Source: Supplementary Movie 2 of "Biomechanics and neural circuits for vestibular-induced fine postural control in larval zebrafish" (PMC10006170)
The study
The authors tilt larval zebrafish sideways (roll) in a small water-filled chamber, film their behavior, and study the mechanics, neurons and muscles involved.

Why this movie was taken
It is the pectoral fin-removed version of the same test on an intact fish. Both pectoral fins were removed with forceps at 5 days postfertilization; the fish was filmed at 6 days, in the dark under infrared light, at 100 frames per second. No fluorescent marker; genotype not stated. Only trials without swimming were kept. Top left: frontal view, mirror-flipped so left (L) and right (R) match the dorsal view. Right: dorsal view, head at top. Middle left: chamber tilt against time (-2 to 8 s); tilt is left-down, from 0 to 20° over about 2 s. Both cameras rotate with the chamber; the frontal image appears counter-rotated. After the original-speed video, 0 to 2 s is replayed at 0.2× speed, so the clock jumps back. Arrowheads are added by the authors. No scale bar visible.

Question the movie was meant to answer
How do the head and body of a fish without pectoral fins behave during and after a roll tilt?

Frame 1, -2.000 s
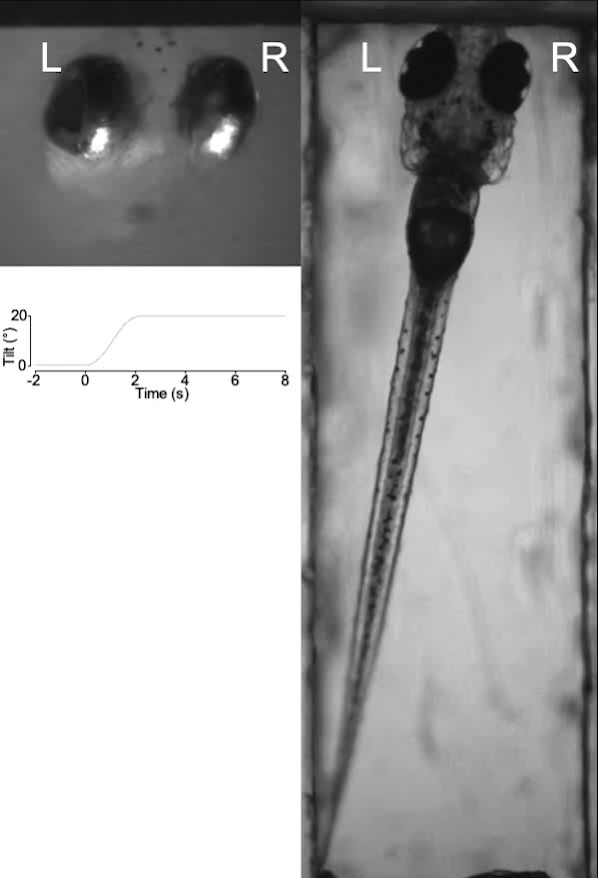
This is a six-day-old zebrafish larva holding itself upright in still water, a posture that must be actively maintained. Its gas-filled swim bladder, the dark oval in the anterior trunk, provides lift, while denser tissue pulls down. In larvae generally, buoyancy and gravity are poorly aligned for stability, so a small roll can grow unless corrected.

In darkness the fish cannot rely on vision. From other work, the main roll sensor is the utricle of each inner ear, whose otolith shears hair cells when the head tilts. Those signals reach brainstem vestibular neurons, which drive eye muscles and, through descending pathways, spinal motor neurons. Eye counter-rotation could therefore report vestibular sensing, while trunk or tail muscles could right the body. With the pectoral fins removed, the left-down tilt asks whether posture can recover without fins or swimming.

Two seconds before the tilt, the fish is at rest and near upright: its eyes sit almost level from the front, and its head, trunk and tail form a nearly straight line from above. The whole body lies obliquely, tail toward the left wall, which is heading rather than bending. No fins project behind the gills, consistent with the surgery. A single frame cannot show whether its muscles are tonically active.

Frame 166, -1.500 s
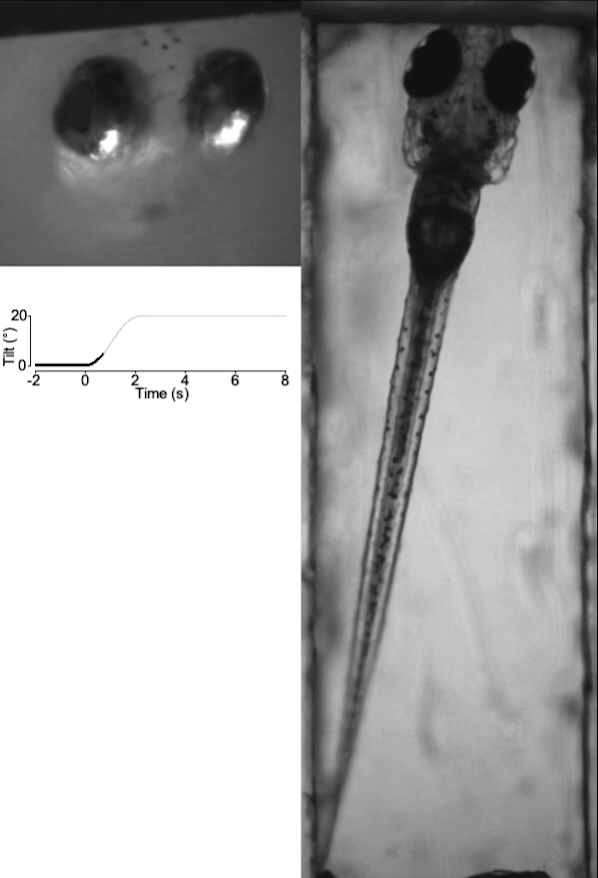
The larva is being rolled left-down and its head is going most of the way with the chamber, with no clear correction yet. By the movie's own tilt trace, this frame is about 0.75 s after tilt onset, with the chamber near 5°. Before onset, the fish held its posture without swimming; now the line between its eyes has tilted left-down by about 3–4° from its resting angle, slightly less than the chamber. The rotating water probably carries the body passively, and buoyancy acting off-line from gravity may add to the roll.

The utricles are presumably beginning to signal this head tilt, but eye counter-rotation cannot be separated from head roll at such a small angle. From above, the trunk and tail stay almost straight. The head lies very slightly further right relative to the swim bladder, a shift too small to distinguish an early bend from drift or a changed viewing angle. Any righting response is therefore absent or too weak to see so far.

Throughout this interval the throat floor probably pumps: the underside of the head brightens faintly, and a dark patch low on the head drops and then climbs, roughly every 0.4 s. This looks like resting breathing, already running before the tilt.

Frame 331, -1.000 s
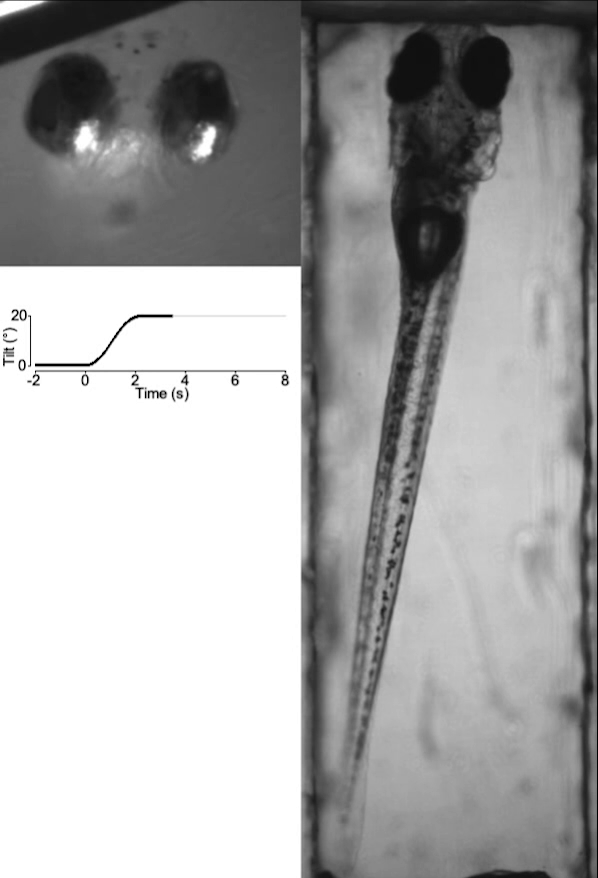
The larva rights itself without pectoral fins or a swim stroke, so fins are not essential for this recovery. By the movie's trace, its head follows the chamber only to a left-down roll of 7–8°, peaking near 1.5 s. From about 0.8 to 1.3 s the head angles rightward, toward the raised side, while the swim bladder shifts left, making a shallow bend of about 5° that lasts until nearly 1.9 s; the tail end then moves off the left wall. Bend and roll fade together, and by about 2.5–3 s the eyes are nearly level while the chamber stays tilted. Relative roll alone would not explain the bend, which fades as that roll grows; the earlier slight head shift was probably its start. The head then keeps turning left, ending a few degrees left of its resting line with the trunk, as the eye line passes slightly to right-down. This may be a small counter-bend against overshoot, although the changed viewing angle contributes.

The bend probably displaces the bladder toward the lowered left side, so buoyancy and gravity form a righting couple. Utricular signals could drive this through descending neurons and right-sided trunk muscle, then fade as the head levels. Changed trunk pigment alignment suggests the trunk also rolled relative to the chamber.

Probable breathing carries on through recovery, with flashes beneath the head near 2.2, 2.65, 3.1 and 3.6 s.

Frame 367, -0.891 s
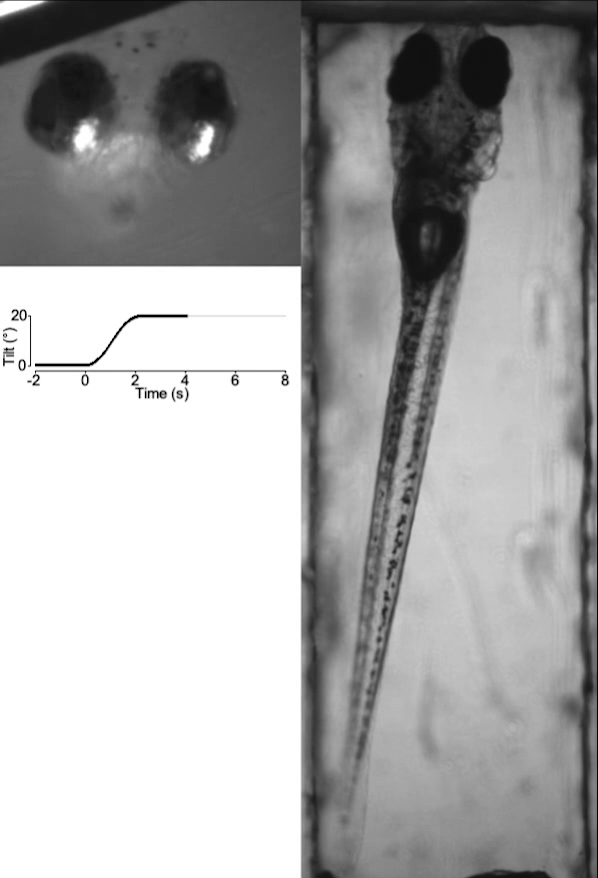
The larva now holds its recovered posture, from about 3.5 to 4.1 s on the movie's own clock. Its eyes stay nearly level while the chamber remains at 20°, and its trunk and tail stay almost straight, with no renewed rightward bend or swim stroke. The head eases another degree or so leftward, so it now points several degrees left of its resting line with the trunk. The fish is therefore keeping upright relative to gravity rather than to the chamber, without holding the bend that preceded recovery. This fits the idea that the utricular error signal shrank, or slightly reversed, once the head levelled, letting the righting drive relax. Weak tonic muscle activity could still be trimming posture below what can be seen here.

Early in the interval, the fish probably makes another breathing stroke: the underside of the head between the eyes flashes near 3.6 s and the side of the head near the left gill widens. The widening is gone within about 0.1 s, while the brightness fades over about 0.4 s. The eyes and trunk do not shift lastingly with it, so it looks like buccal pumping rather than a righting action.

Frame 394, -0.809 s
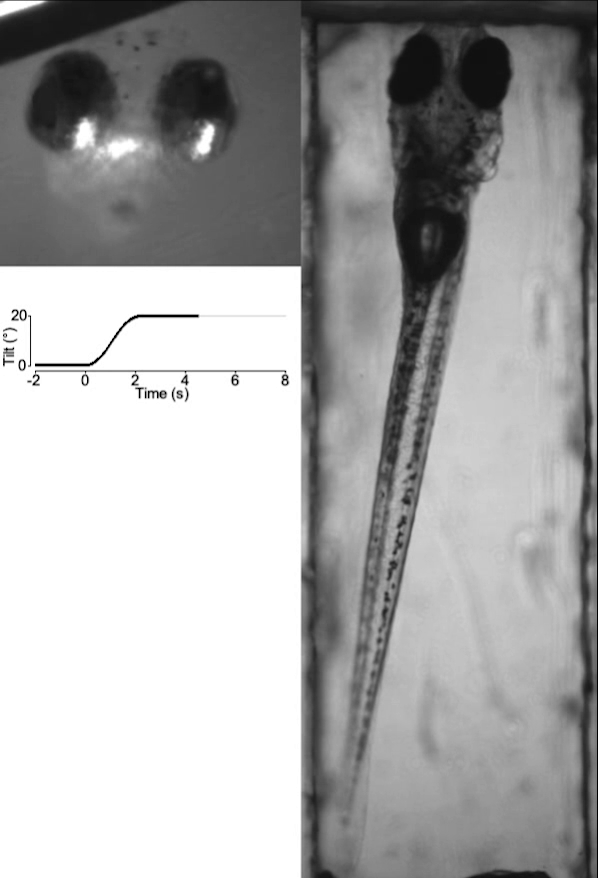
The larva keeps its recovered posture from about 4.1 to 4.55 s on the movie's clock, with its eyes nearly level and its trunk and tail straight while the chamber stays at 20°. No renewed righting bend or swim stroke appears, so any remaining postural trimming is below what can be seen.

What does move is probably the jaw and gill apparatus. The underside of the head between the eyes brightens sharply just after 4.1 s, while the left gill region bulges. The bulge is gone within about 0.1 s and the brightness fades over about 0.3 s, and the underside begins to brighten again at the end of the interval. The strokes have now come at intervals of about half a second since the chamber stopped, so this is rhythmic buccal pumping rather than an isolated gape. In larvae of this age, such movements send water over the developing gills, while much oxygen still enters through the skin. The eyes and trunk stay put through each one, so they probably play no part in the righting.

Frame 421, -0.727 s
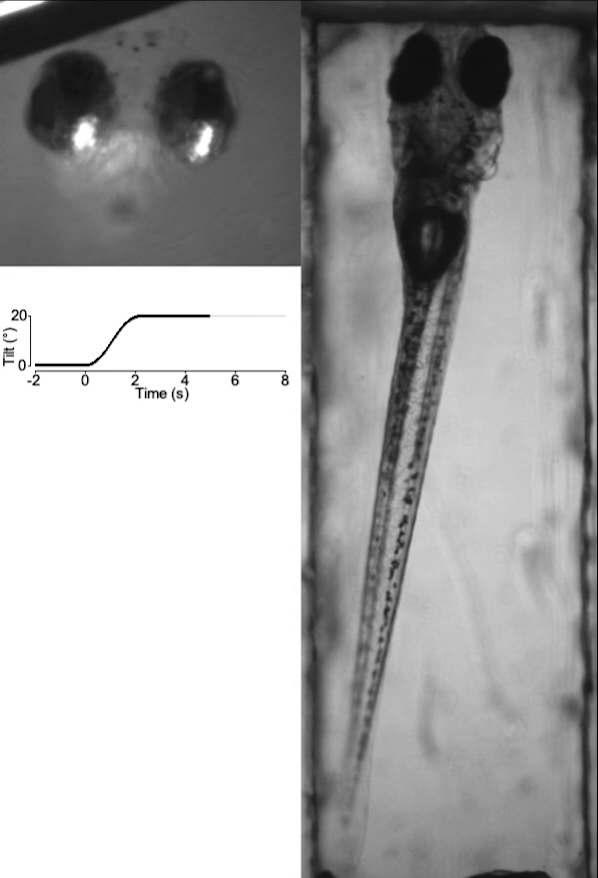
The larva holds its recovered posture from about 4.5 to 5.0 s on the movie's clock. Its eyes stay nearly level and its trunk and tail stay straight, although the chamber remains at 20°. It has now stayed upright for about two seconds without a renewed righting bend or a swim stroke, so the righted posture is stable at the resolution seen here. The frames cannot tell whether weak tonic trunk muscle activity maintains it or whether buoyancy and weight are now close to balanced.

The probable jaw and gill movement recurs: the underside of the head brightens to a peak near 4.6 s, as the left gill region bulges briefly, then fades more slowly until about 5.0 s. It follows the previous stroke by a little under half a second, so the breathing rhythm continues. The brightness reports a change in how this surface reflects light, so it cannot show when the mouth opens or closes. The steady eyes and trunk again separate this movement from righting.

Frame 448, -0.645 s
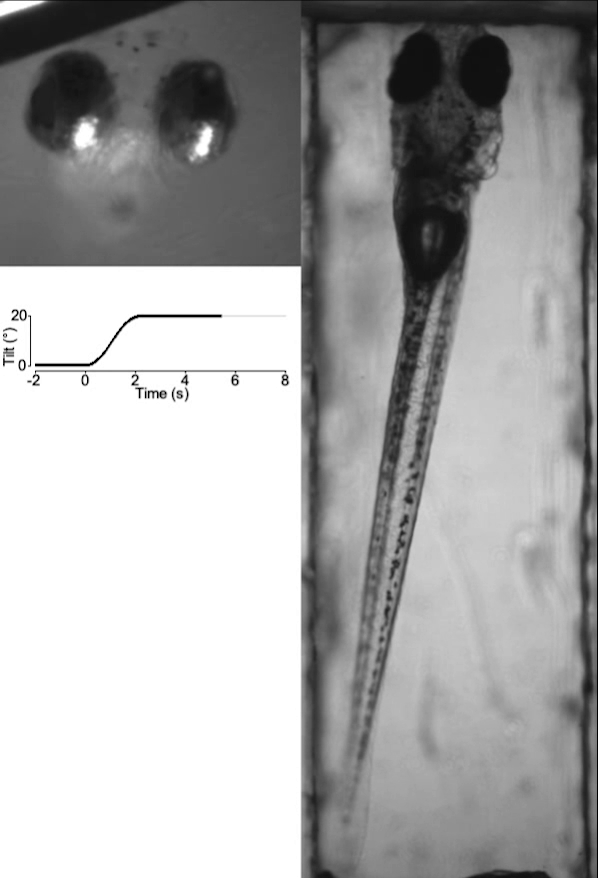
The larva stays righted from about 5.0 to 5.45 s on the movie's clock, and its probable breathing movement comes round again. Its eyes remain nearly level and its trunk and tail straight in the 20° chamber, so the fin-less posture has been held for more than two seconds with no visible new correction.

The underside of the head brightens abruptly just after 5.0 s while the left gill region bulges slightly. The bulge is gone within about 0.1 s, and the brightness fades by about 5.4 s. The stroke follows the last by a little under half a second, a rhythm near two per second. That would fit a brainstem breathing circuit driving jaw and gill-cover muscles, and is somewhat faster than the 94 breaths per minute reported for lightly anaesthetised zebrafish larvae in oxygenated water [PMC4839714]. A larval heart can beat at a similar rate, but the gill bulge favours buccal pumping. The fast onset and slower fade suggest a quick stroke followed by a gradual return.

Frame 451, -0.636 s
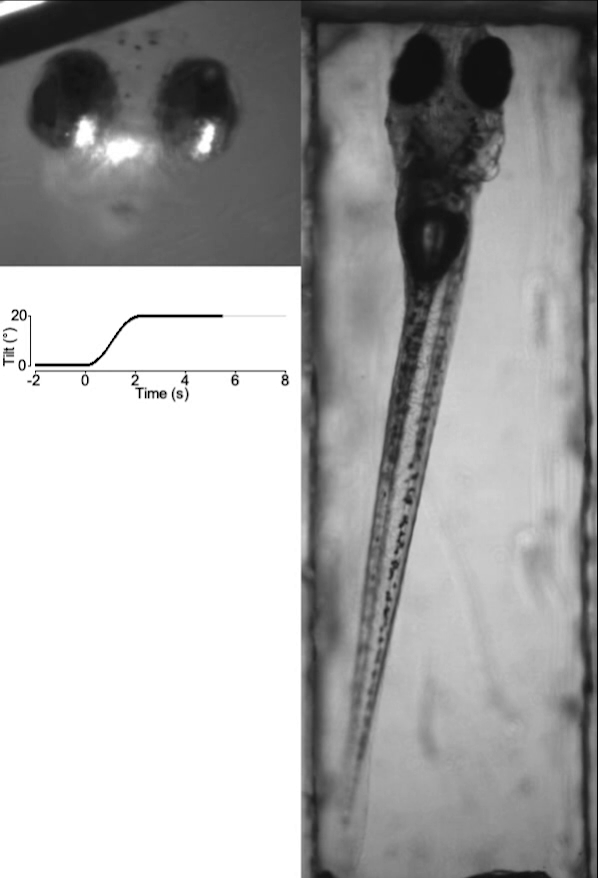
The larva starts another probable breathing stroke while staying righted, at about 5.5 s on the movie's clock. Within roughly 0.05 s the underside of the head brightens strongly and the left gill region bulges outward. The stroke comes again a little under half a second after the last, so the rhythm near two per second holds. The bulge arriving together with the flash suggests that jaw or hyoid muscles and the gill cover move as one, as expected if a brainstem circuit drives buccal pumping.

The one-sided bulge need not mean one-sided muscle action. With the fish upright in a left-down chamber, the tilted dorsal camera sees more of its left flank, so expansion there would show best.

The head and swim bladder shift very slightly rightward together, possibly as recoil from the stroke. The eyes remain nearly level and the trunk straight, so no new righting bend has begun.

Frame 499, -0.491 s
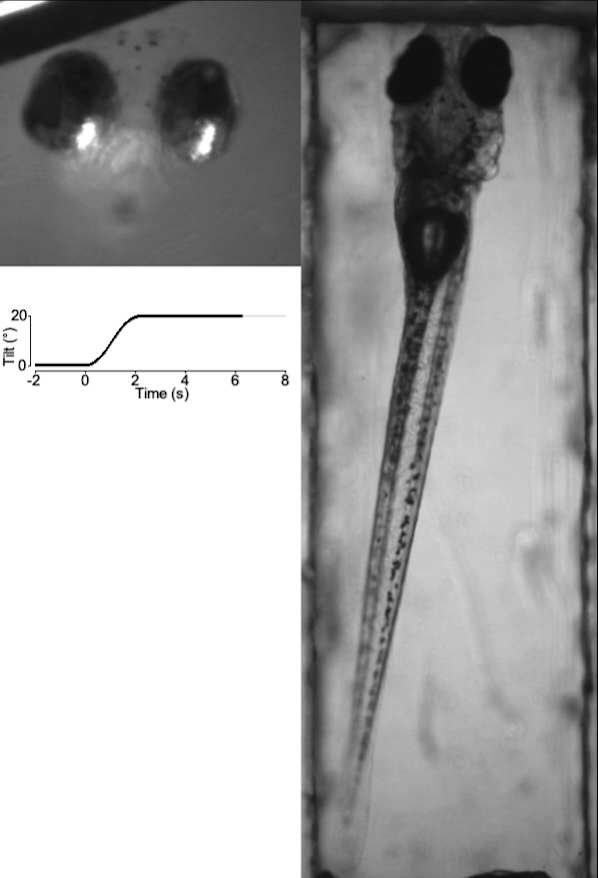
The larva makes a quick horizontal eye movement, a conjugate saccade to its right, while its trunk stays righted. Within about 0.05 s, between 5.9 and 5.95 s on the movie's clock, both eyes turn about 8–10° the same way: the left eye forward, looking more oblique from above and broader from the front, and the right eye backward. The left eye keeps most of this turn to the end of the interval, but the right eye drifts back by more than half within about 0.3 s. The head, swim bladder and tail hardly move, so this is eye rotation rather than a body turn. Hindbrain saccade neurons could drive it through the left medial rectus and right lateral rectus. In other work, larvae make spontaneous saccades in darkness, followed by drift back toward centre [PMC5050213]. Its late timing and horizontal direction make a righting role or roll counter-rotation unlikely.

After the stroke begun near 5.5 s fades, the underside of the head brightens again from 5.95 s, about 0.45 s later, with a left gill bulge near 6.0 s. This stroke starts within about 0.05 s of the saccade; a single coincidence cannot show that the two are linked.

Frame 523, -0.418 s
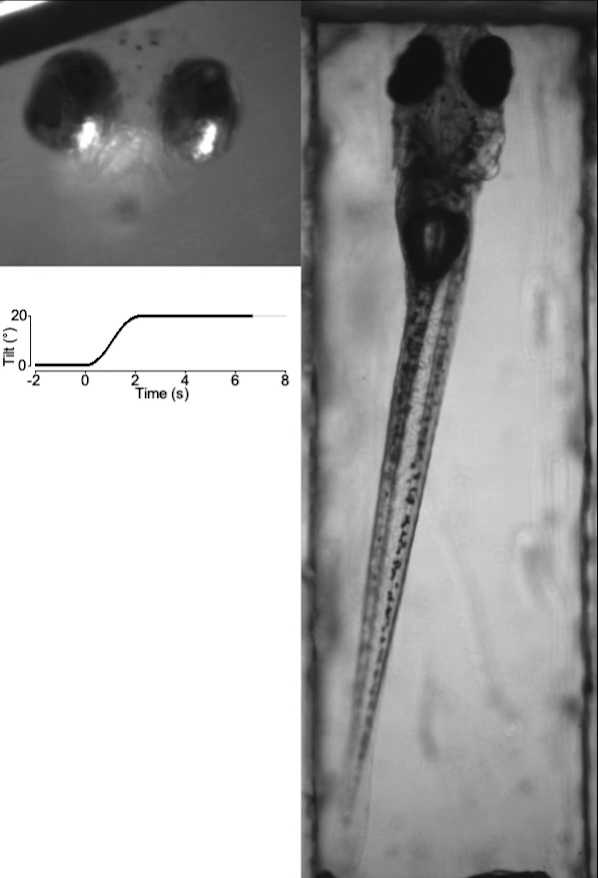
The larva makes another probable breathing stroke about 0.4 s after the last, while keeping its righted posture and part of its new gaze. Just after 6.3 s on the movie's clock, the underside of the head brightens abruptly and the left gill region bulges, then the brightness fades gradually until about 6.7 s, the same fast-then-slow course as before. The interval is only slightly shorter than the earlier half-second, so the breathing rhythm varies mildly. A brainstem breathing circuit could produce such variation, and nothing here links it to the eye movement.

The left eye stays close to where the saccade left it, sliding back only a degree or two, while the right eye sits nearer its earlier position, having already drifted back. This fits leaky gaze holding: in other work, a hindbrain velocity-to-position integrator keeps eye muscles tonically active after saccades, and in the dark larval eyes drift back toward centre over seconds, at different speeds in the two eyes [PMC5050213].

The eyes remain nearly level and the trunk straight at 20° of chamber tilt, so no renewed righting bend is visible.

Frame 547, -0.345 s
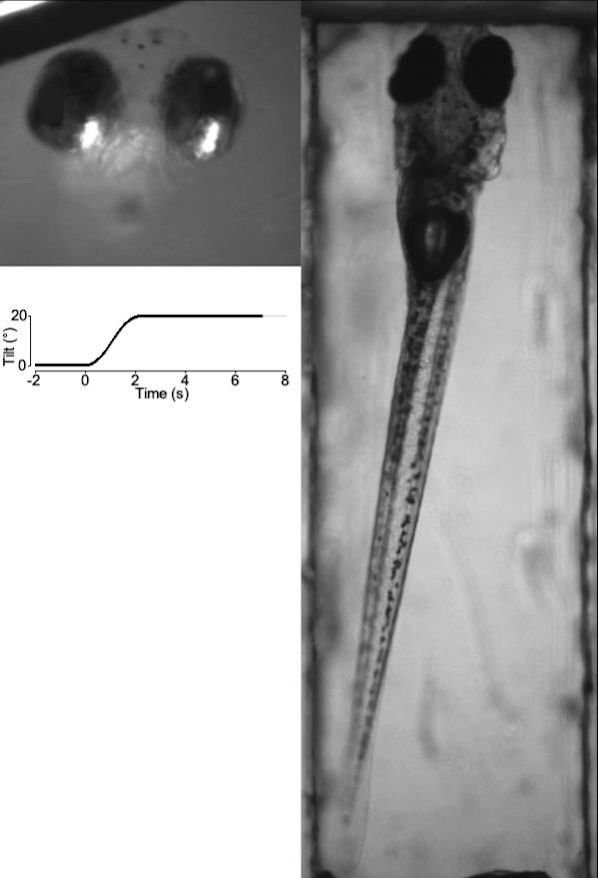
The larva completes another probable breathing stroke while holding its righted posture and part of its shifted gaze, from about 6.7 to 7.1 s on the movie's clock. The underside of the head brightens abruptly near 6.75 s, then dims gradually and is almost back to its starting level by 7.1 s. This stroke follows the last by about 0.4 s, so the slightly quicker pace continues. The left gill outline moves outward only slightly with this flash, so the jaw or throat floor may be moving more visibly than the gill cover.

The left eye has now kept most of its turn for about a second, which fits active gaze holding with some leak; the right eye stays near its position before the saccade. The eyes and swim bladder shift very slightly rightward together, which fits passive drift better than a righting bend, since the trunk stays straight and the eyes nearly level in the 20° chamber.

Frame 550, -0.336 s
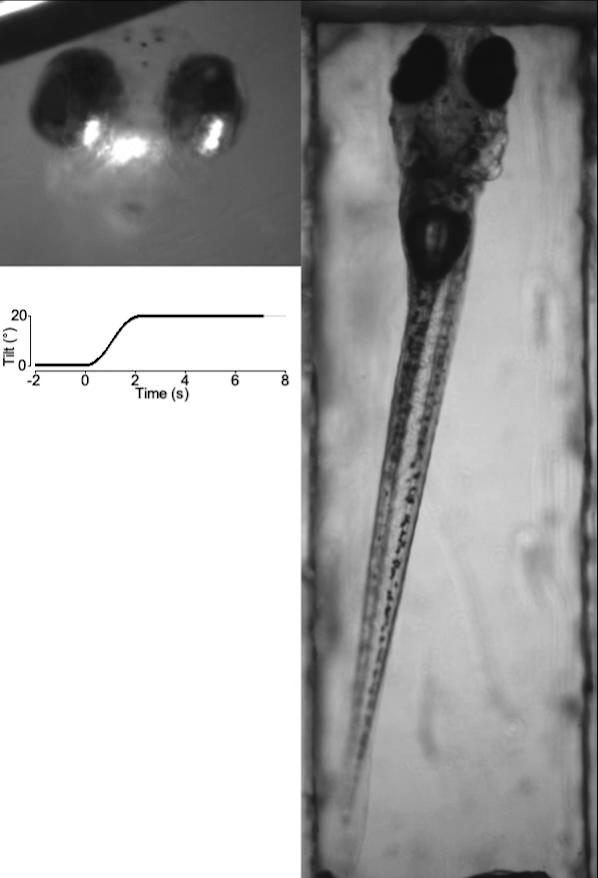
The larva makes another probable breathing stroke while staying righted, at about 7.1–7.15 s on the movie's clock. Within roughly 0.05 s the underside of the head flares brightly and the left gill region bulges outward, about 0.4 s after the last stroke, so the recent quicker pace continues. The bulge, slight in the last stroke, arrives with the flash, again suggesting that jaw or hyoid muscles and the gill cover move as one; it is so brief that its apparent size may depend on when it is caught.

The eyes and the pigment cells between them shift very slightly rightward and upward together, while the swim bladder and tail stay put. As in the earlier stroke near 5.5 s, this fits recoil of the head from the jaw movement better than a new righting bend. The eyes remain nearly level, the trunk straight and the left eye still turned forward, so posture and gaze holding carry on through the stroke.

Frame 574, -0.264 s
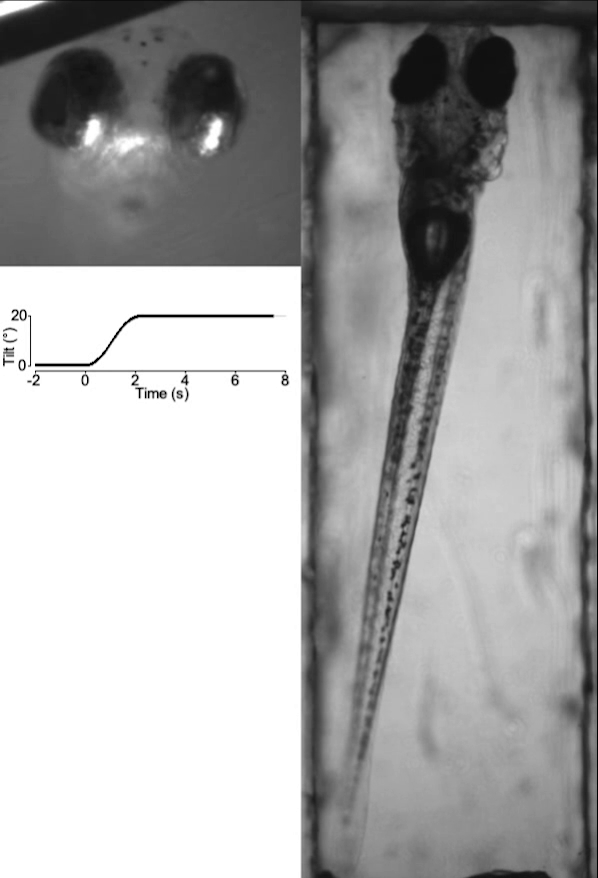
The larva finishes the breathing stroke that began near 7.1 s and probably starts another by about 7.55 s on the movie's clock, while its posture stays righted. The underside of the head peaks in brightness near 7.2 s, drops most over the next 0.1 s, is dimmest near 7.5 s, then begins to brighten again. The new onset comes a little over 0.4 s after the last, so the recent pace of nearly two and a half strokes per second continues. A brainstem breathing circuit probably sets this pace. The left gill outline draws back in after the stroke, as expected if the gill cover takes part.

The left eye still holds most of its post-saccade turn, now for about one and a half seconds, as expected if a slightly leaky gaze-holding integrator is still driving the eye muscles. The eyes remain nearly level and the trunk and tail straight in the 20° chamber. The righted posture has therefore lasted over four seconds without a renewed righting bend, swim stroke or fins.

